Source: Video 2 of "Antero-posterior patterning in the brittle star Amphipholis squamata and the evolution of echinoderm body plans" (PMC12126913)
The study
The authors describe the development and juvenile anatomy of Amphipholis squamata, a small brittle star that broods its young in sacs (bursae) inside the adult, then map where antero-posterior patterning genes are expressed in juveniles.

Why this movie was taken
It is part of the basic description of development. It shows one early larva, a stage that grows embedded in the wall of the bursa and has to be torn free by dissection (done in filtered sea water mixed 1:1 with 7.5% MgCl2; the medium used during filming is not stated). The paper describes larvae of this species as having an outer ectoderm, an esophagus and gut, and left (hydrocoel) and right coeloms; nothing is labelled in the frames. No genetic change, drug test or fluorescent marker is described. It is a single-panel transmitted-light colour view, probably differential interference contrast with a DSLR camera, as for the paper's still images. There are 324 frames; frame interval, total duration and scale are not given.

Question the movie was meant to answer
Does any part of the larva move or change shape during the recording, and if so where, when and how often?

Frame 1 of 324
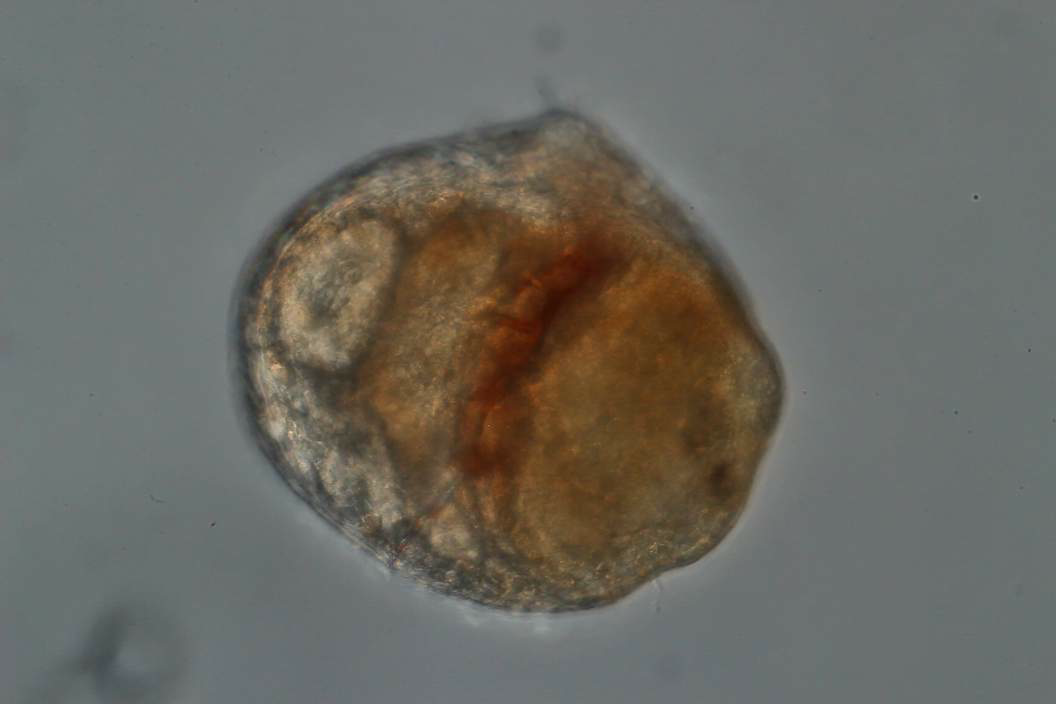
This is an early larva of *Amphipholis squamata*, a brittle star that skips free-swimming life and grows embedded in the mother's bursal wall, from which it probably draws nourishment. An outer ectoderm encloses mesenchyme, an esophagus and gut, and paired coeloms. In echinoderms generally, the left hydrocoel later becomes the water vascular system that feeds the tube feet.

Here the larva is out of the bursa and rounded, with a continuous ectodermal rim and a blunt point on one side, perhaps where it was attached or where the body is beginning to take shape. Beneath the ectoderm at one end lies a thick-walled, pale oval sac with a darker centre, probably a coelom or the esophagus cut in optical section. Tan tissue separates it from a folded, red-brown band and a large yellow-brown mass, which is plausibly the gut; natural pigment supplies this contrast, so these identities are tentative.

The movie asks whether any of these parts moves on its own. Contractile cells around a sac could squeeze it, while cilia could stir its contents without changing its shape. Magnesium used in dissection generally relaxes muscle, so any carry-over could weaken contractions. One frame gives only the resting anatomy and cannot show activity.

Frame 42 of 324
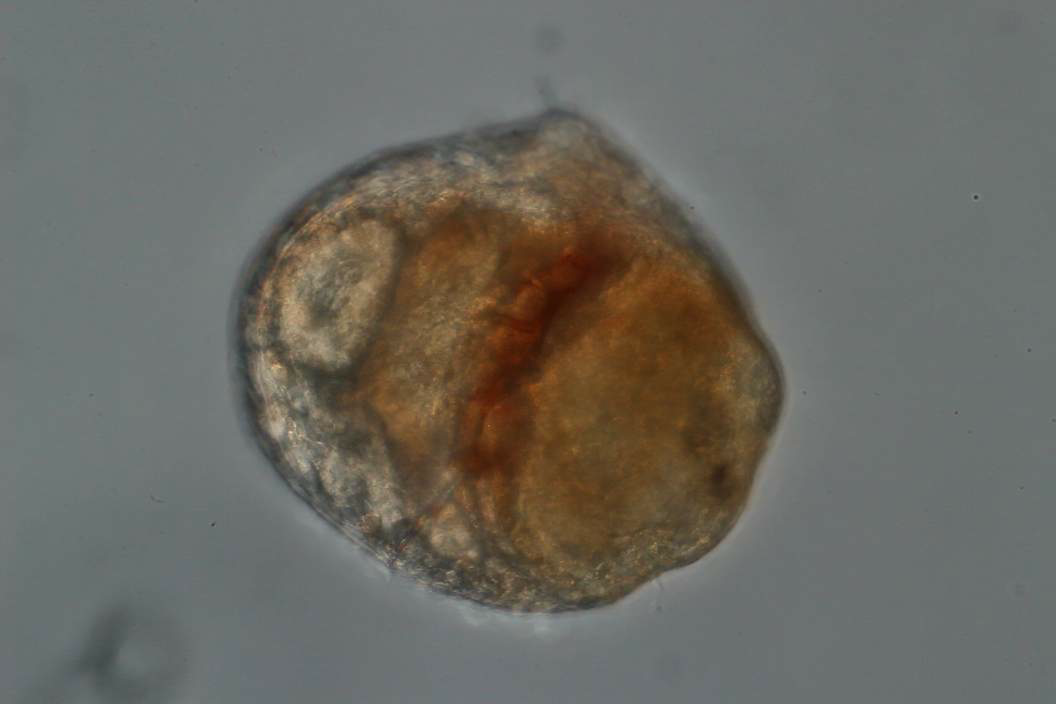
The larva holds still through this stretch. The pale sac keeps its outline and wall thickness, the folded red-brown band keeps its creases, and the ectodermal rim and blunt point stay in place. Slight changes in the grain of the sac's darker centre are no larger than ordinary frame-to-frame flicker, so they are not evidence of cilia stirring fluid inside.

Because the whole body also stays put, ciliary beating is not visibly rotating or propelling the larva, though it may simply be resting against the slide. If any part does contract, it is either in a pause between contractions or moving too briefly or too slightly to register here. Lingering magnesium could also be keeping muscle relaxed. This quiet interval gives a resting shape against which a later squeeze could be recognised, but it cannot yet tell an intermittently active organ from an inactive one.

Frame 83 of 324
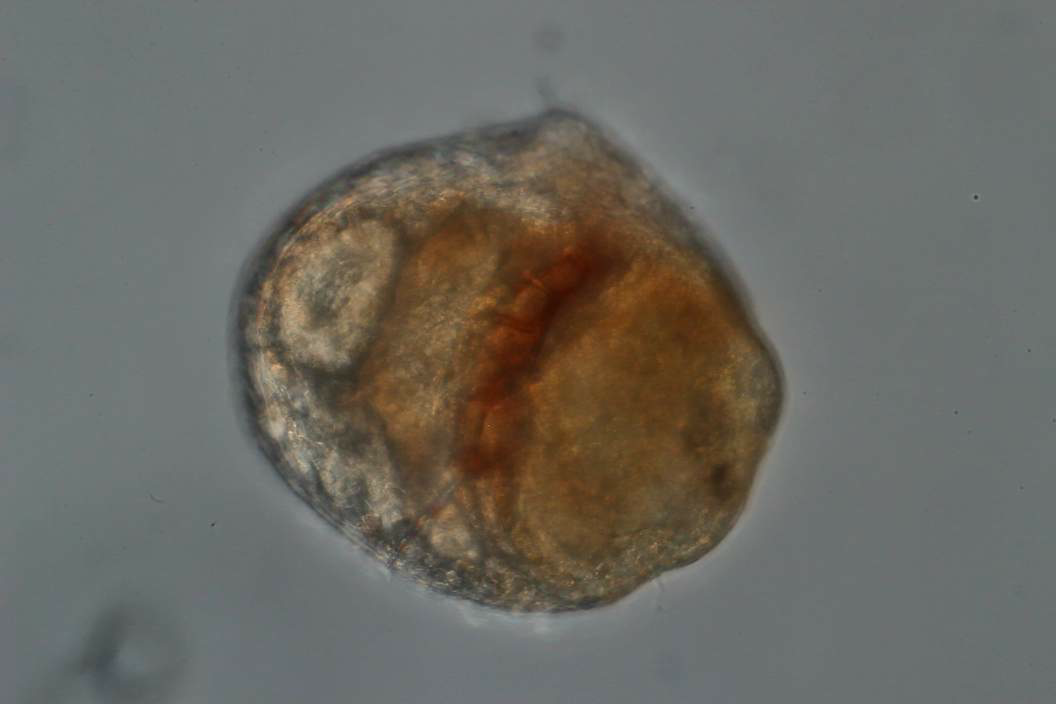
The larva still shows no definite contraction. The pale sac keeps its outline and its spacing from the ectoderm, the folded red-brown band keeps its creases, and the large yellow-brown mass does not bulge or shrink, so no fluid or gut content is visibly being pushed from one compartment to another. Faint differences along the lower part of the band and in the sac's centre do not build into a directed movement. Fine ciliary activity inside the sac remains possible, but these frames do not resolve it.

This second quiet stretch argues against frequent, large squeezes, because no frame in it departs from the resting shape. Without a known frame interval, the pause cannot be turned into a rate. Infrequent contractions, residual magnesium relaxation and muscle that is not yet functional all remain plausible.

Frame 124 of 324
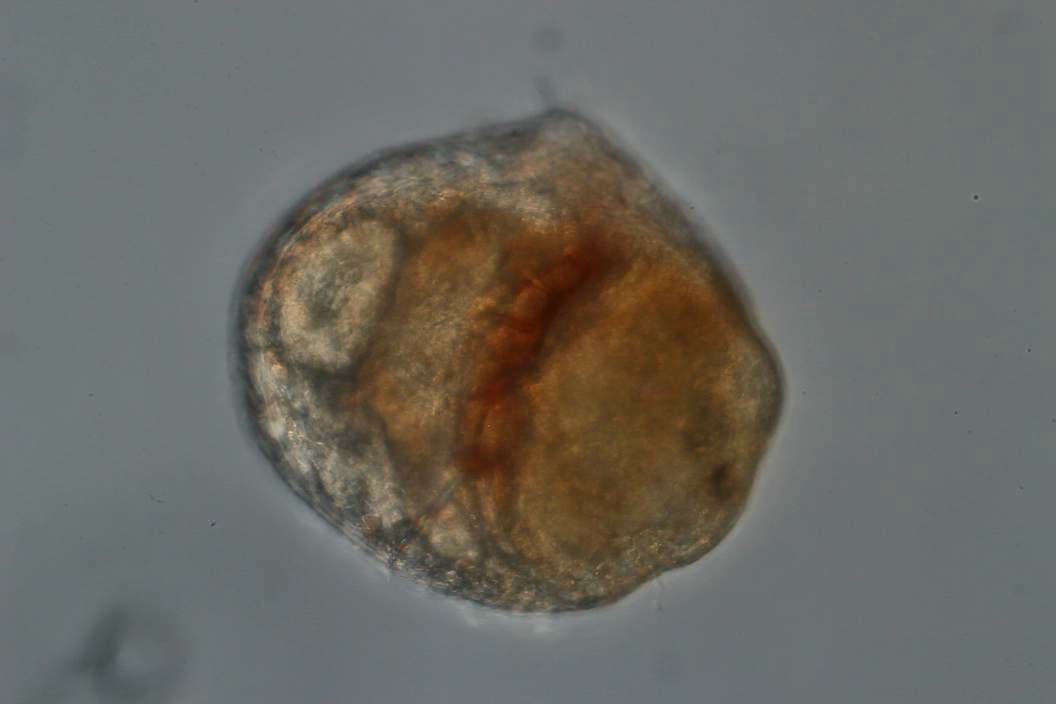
The larva remains at rest, with no definite squeeze of any compartment. The pale sac keeps essentially the same length, width and wall thickness. The tan tissue beside it, the creased red-brown band and the yellow-brown mass also keep their boundaries, so no wall is visibly shortening and no contents are visibly displaced. At the end of the interval, the sac's margin and the lower part of the band look very slightly different, but the shift is too close to frame-to-frame flicker to call the start of a contraction.

More than a third of the recording has now passed without a clear movement, which argues against a continuous, large-amplitude rhythm like a steadily beating pump. It does not exclude widely spaced contractions, very brief twitches or ciliary flow too fine to resolve. The stable ectodermal outline also gives no sign of the larva swelling or collapsing after dissection.

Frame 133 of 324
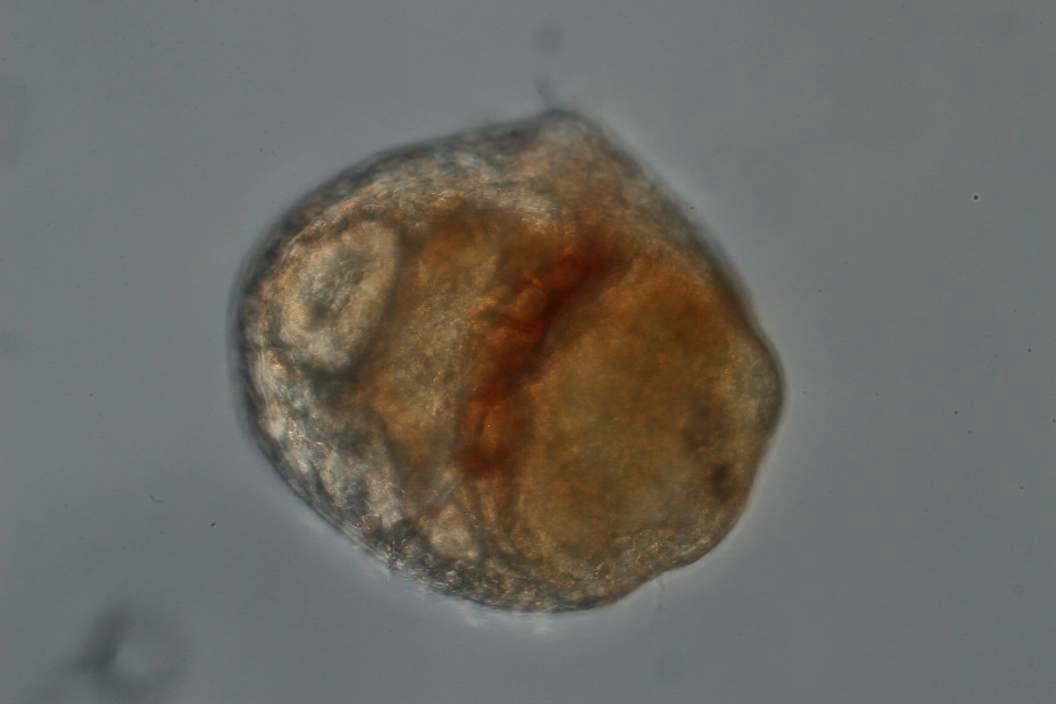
The pale sac now makes the first clear movement of the recording. It is at rest until about frame 129, then changes over the last four frames, a little further in each. Its upper inner border moves toward the gut by about 2% of the sac's length, its outer border draws in slightly, and its centre becomes sharper and more elongated, while its length stays the same. The ectoderm beside it pushes outward by a similarly small amount. The red-brown band, the yellow-brown mass and the blunt point stay in place, so this is a local change and not drift of the larva or a general refocus.

The speed relative to the long rest fits contractile cells in or around the sac wall shortening; cilia would not normally reshape a thick wall. With so small a displacement, the sac may mainly be tilting or shifting, and a real squeeze of its cavity is not proven. In sea urchin larvae, cells from the coelomic pouches extend over the esophagus and form the muscle used in swallowing (PMC4175510), so an esophagus or a coelom beside it could both move this way. Any residual magnesium has not abolished contraction.

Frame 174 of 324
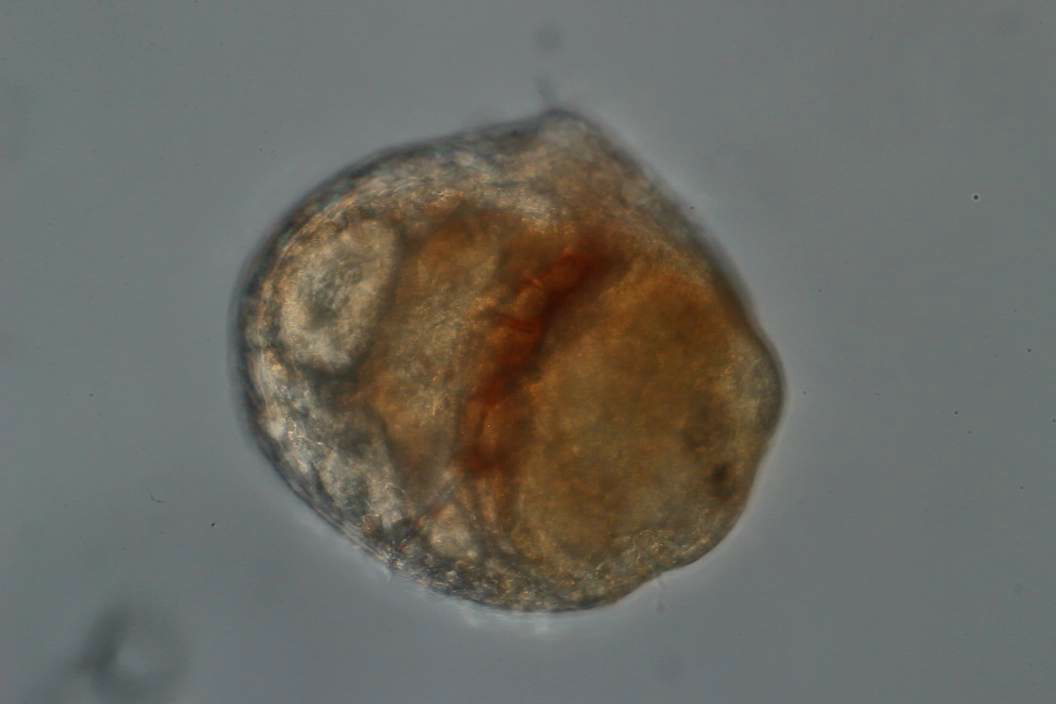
The sac's first movement deepens slightly for another two frames, then reverses. Its greatest displacement is at about frame 135; the largest single step back comes at 137, when the inner border and the ectoderm beside it both retreat, and by about 142 the broad oval with its wider, more diffuse centre has returned. It then holds that form to the end of the interval, so the whole twitch, about twelve frames from start to near-recovery, is short compared with the rest around it.

Near-complete recovery argues against collapse or damage and supports contractile cells shortening and then letting go. The wall is probably pulled back by its own elasticity, by returning fluid, or by both, although no flow is visible. A brief tilt of the sac, tugged by neighbouring muscle, would also be reversible and remains possible. The tan tissue moves only barely, and the red-brown band and yellow-brown mass do not visibly respond, so nothing shows contents passing into the gut.

No comparable twitch occurred in the quiet stretch before it, so this is an infrequent event. One event does not yet establish a rhythm.

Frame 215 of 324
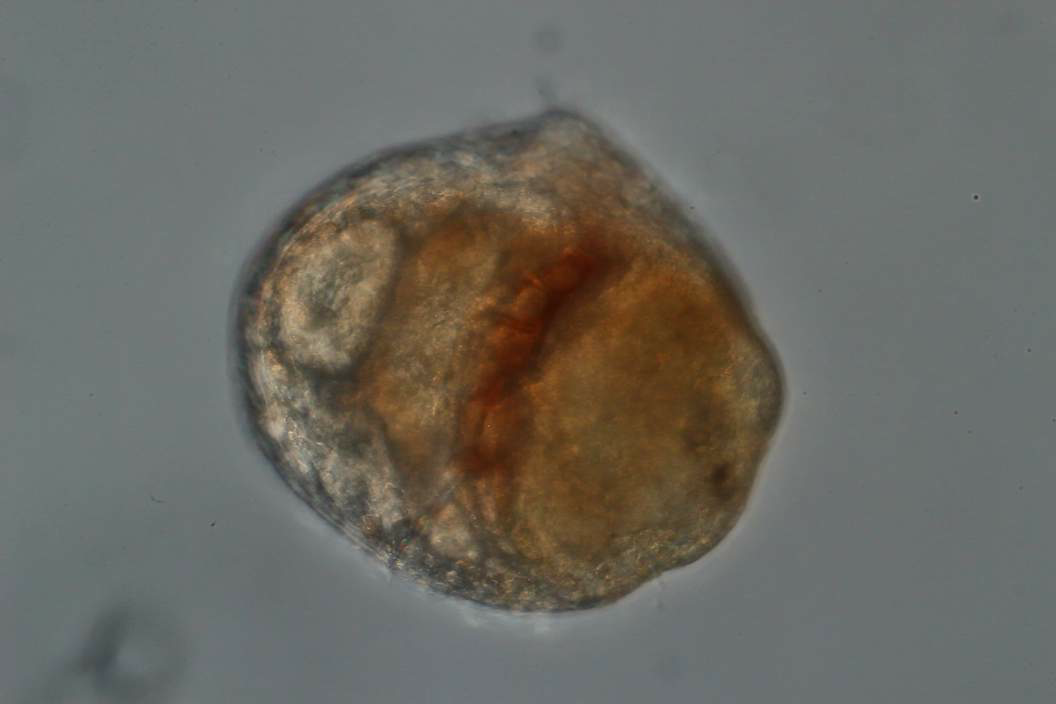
The larva is at rest again, and the sac holds its relaxed shape throughout. Its broad oval outline, wall thickness and diffuse centre match those seen before and after the twitch, and the tan tissue, red-brown band and yellow-brown mass keep their boundaries. The first movement was therefore not followed by a quick train of similar ones, as would be expected of a fast, steadily beating pump.

The sac has now stayed relaxed for about 75 frames since recovering, still less than the roughly 130 quiet frames before the twitch. A slow rhythm with long pauses remains possible, as does an isolated twitch, perhaps spontaneous or provoked by handling. The return to rest suggests that the contractile cells are not holding lasting tension. With no visible filling or emptying, this pause does not help decide between a coelom and an esophagus.

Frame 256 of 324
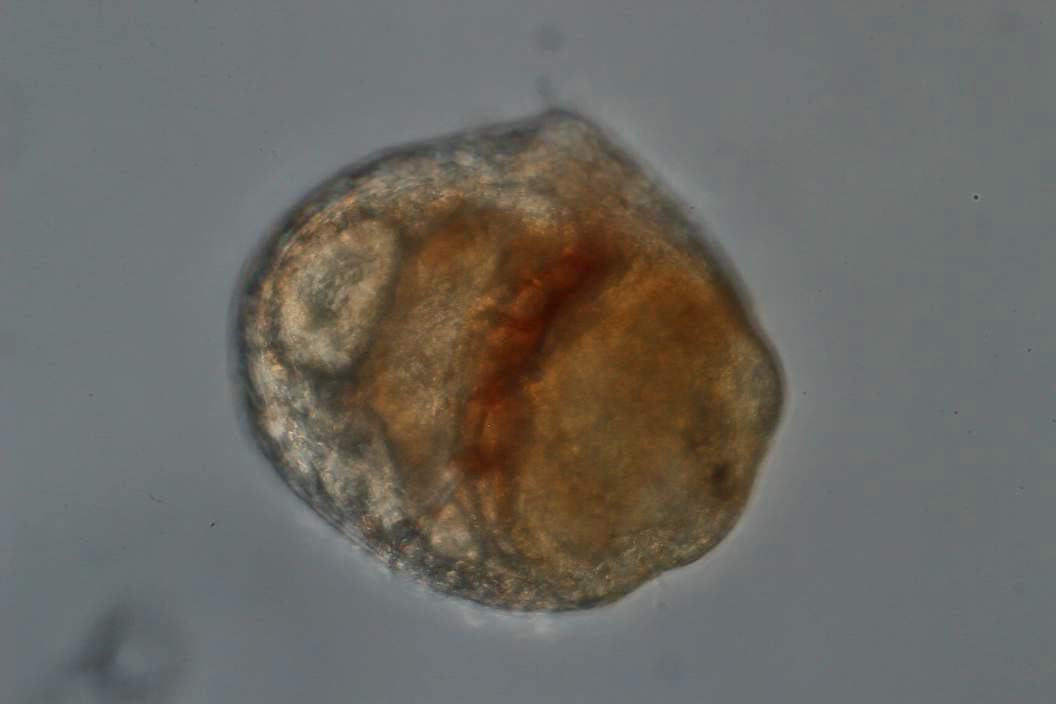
The larva stays at rest, and the sac makes no second movement. Its oval outline, thick wall and diffuse centre persist. Below it, the pale tissue under the ectoderm and the border of the tan tissue keep their positions. The lower folds of the red-brown band may look slightly crisper by the end, but they do not shorten or travel as a peristaltic wave would, so a small change in focus is the simpler reading.

The sac has now been relaxed for roughly 115 frames since recovering, approaching the 130 or so quiet frames before its twitch. If a slow, regular pacemaker drives it, another movement could come soon; continued rest would favour irregular or isolated activity, although one earlier pause of unknown starting point is a weak guide. The unchanged gut-like mass and ectoderm still place the only clear movement at the sac.

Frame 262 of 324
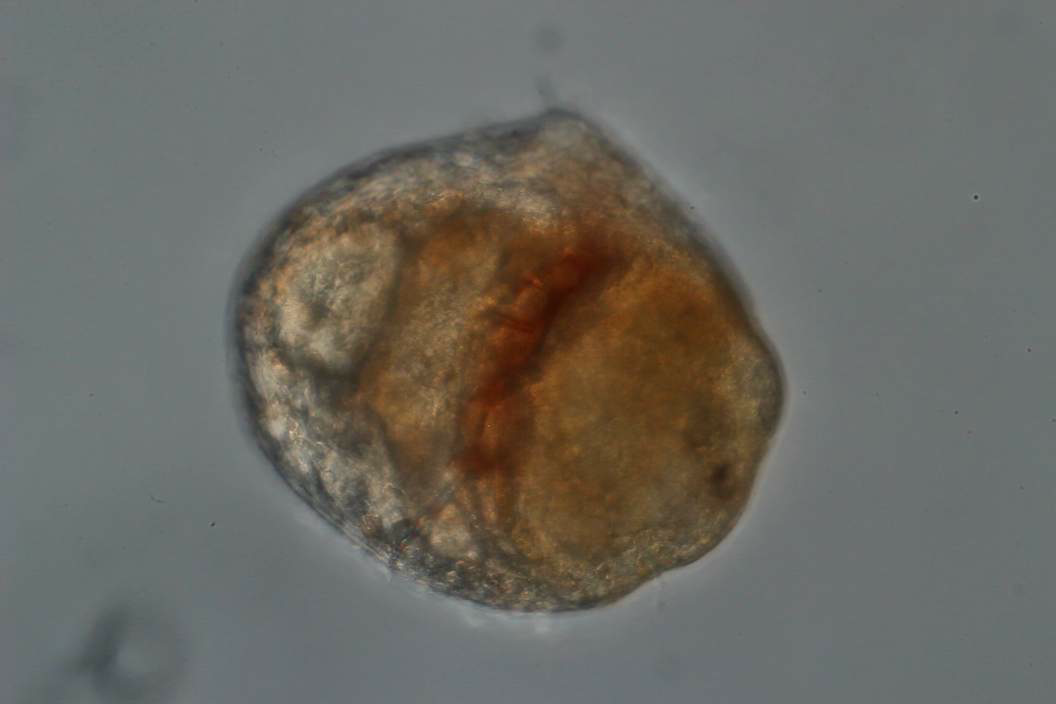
The sac begins a second movement, right at the end of this interval. It stays relaxed through four frames, stirs faintly in the fifth, then clearly changes in the last: its dark centre contracts to a smaller spot nearer the outer, lower side, its wall looks thicker there, and its outer margin blurs. Its long axis has already shortened by about 4%, which did not happen in the first twitch. The neighbouring ectoderm bulges outward slightly and the tan tissue on the other side is nudged away, while the yellow-brown mass and blunt point stay put, so the larva has not drifted.

Contractile cells in or around the wall have probably begun shortening again, this time drawing the two ends of the sac together; the sac may also be tilting out of focus. This is therefore either a stronger contraction or a different movement.

The two onsets lie about 130 frames apart. Recurrence weakens the idea of a single handling-induced twitch and favours intermittent spontaneous activity, perhaps slowly paced, but one interval cannot establish regularity. No transfer of contents into the gut is visible.

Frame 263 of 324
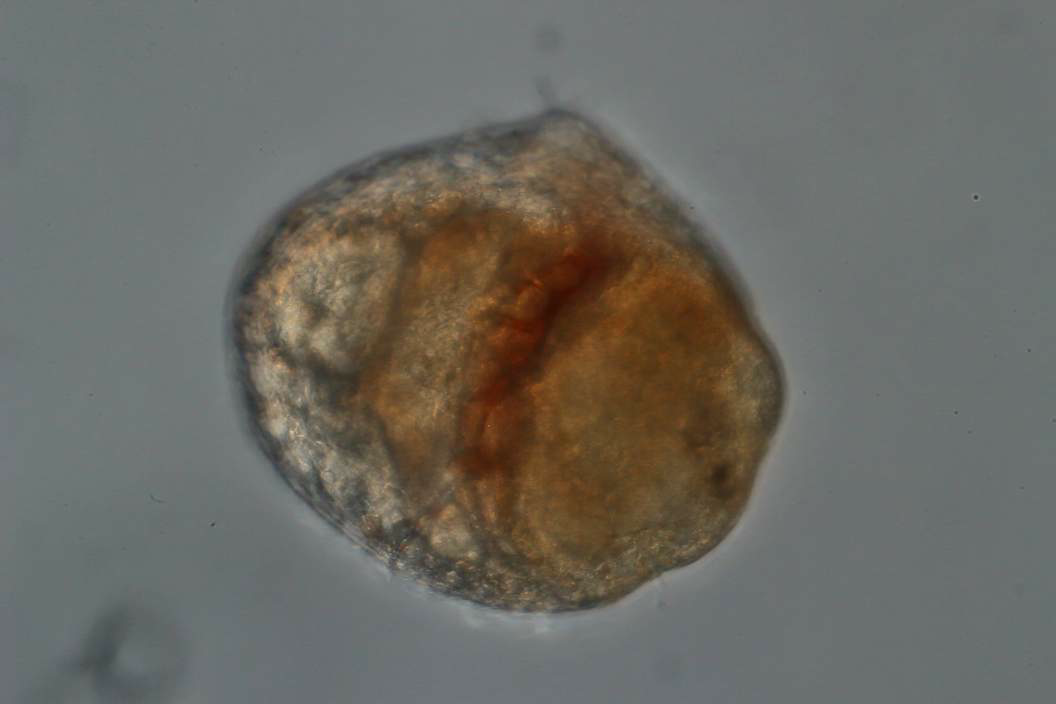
The sac's second movement carries on into this single frame step, so its contractile cells are probably still shortening. The compact dark centre loses its crisp edge and becomes a fainter, irregular cleft. The pale wall around it looks more uneven, as if the lining were folding inward, and the outer side blurs into the tissue under the ectoderm. The lower end of the sac draws up a little further, while the ectoderm on one side and the tan tissue on the other are both pushed farther from it, so the sac is pushing its neighbours apart instead of narrowing.

The yellow-brown mass and the blunt point hardly move and the red-brown band shifts only minimally, which keeps the activity local. The blurring means that part of the apparent closing of the cavity could be the sac tilting or being pushed through the focal plane. Two successive steps of change make a passing flicker less likely, but peak contraction cannot yet be identified, and no contents are seen moving out.

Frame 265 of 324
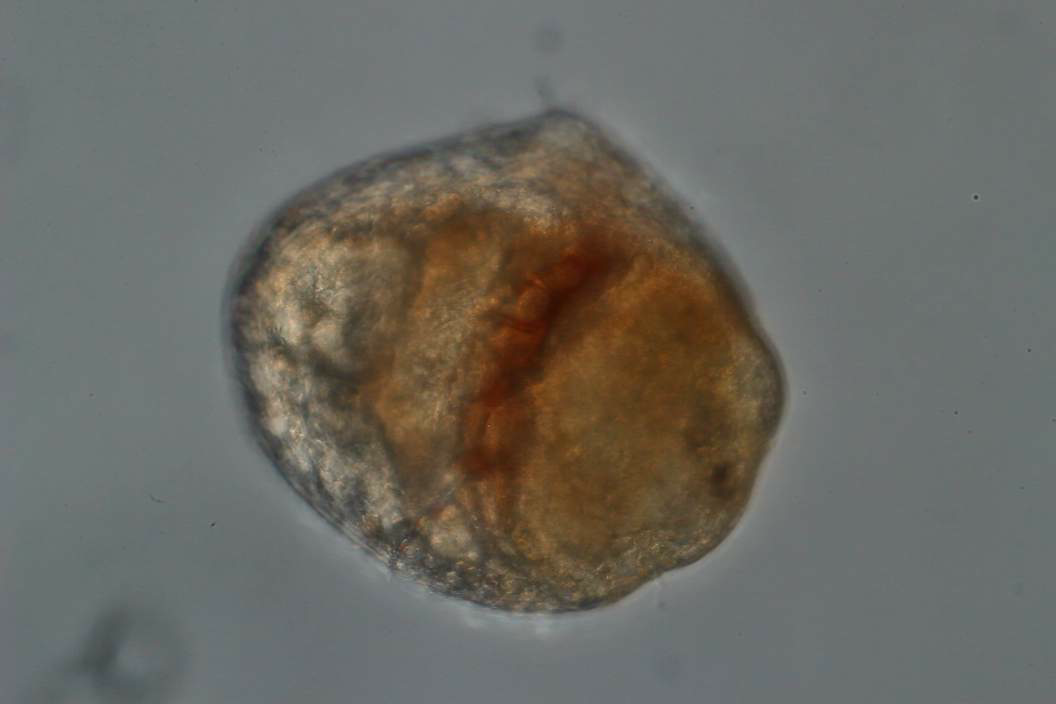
The sac keeps contracting, and it now pushes the tissue around it. Its long axis is down to about 86% of the resting length, the ectoderm beside it bulges outward, and on its inner side the tan tissue and the upper red-brown band are displaced away from it. The displacement shrinks with distance: clear in the tan tissue, about half as large in the upper band, slight in the yellow-brown mass, and absent at the blunt point. This grading marks the sac as the source and rules out drift of the whole larva.

A sac that shortens end to end while its flanks are forced apart fits contractile cells running along its length and enclosed contents that do not escape quickly, so that it becomes rounder. Meanwhile the cleft left by the cavity fades and the inner border greys, so part of the sac may also be rolling through the focal plane, and the cavity's disappearance cannot be read as full closure. The band's movement is explained by being pushed and does not by itself show a connection such as an esophagus joined to the gut would have. No contents visibly pass between them.

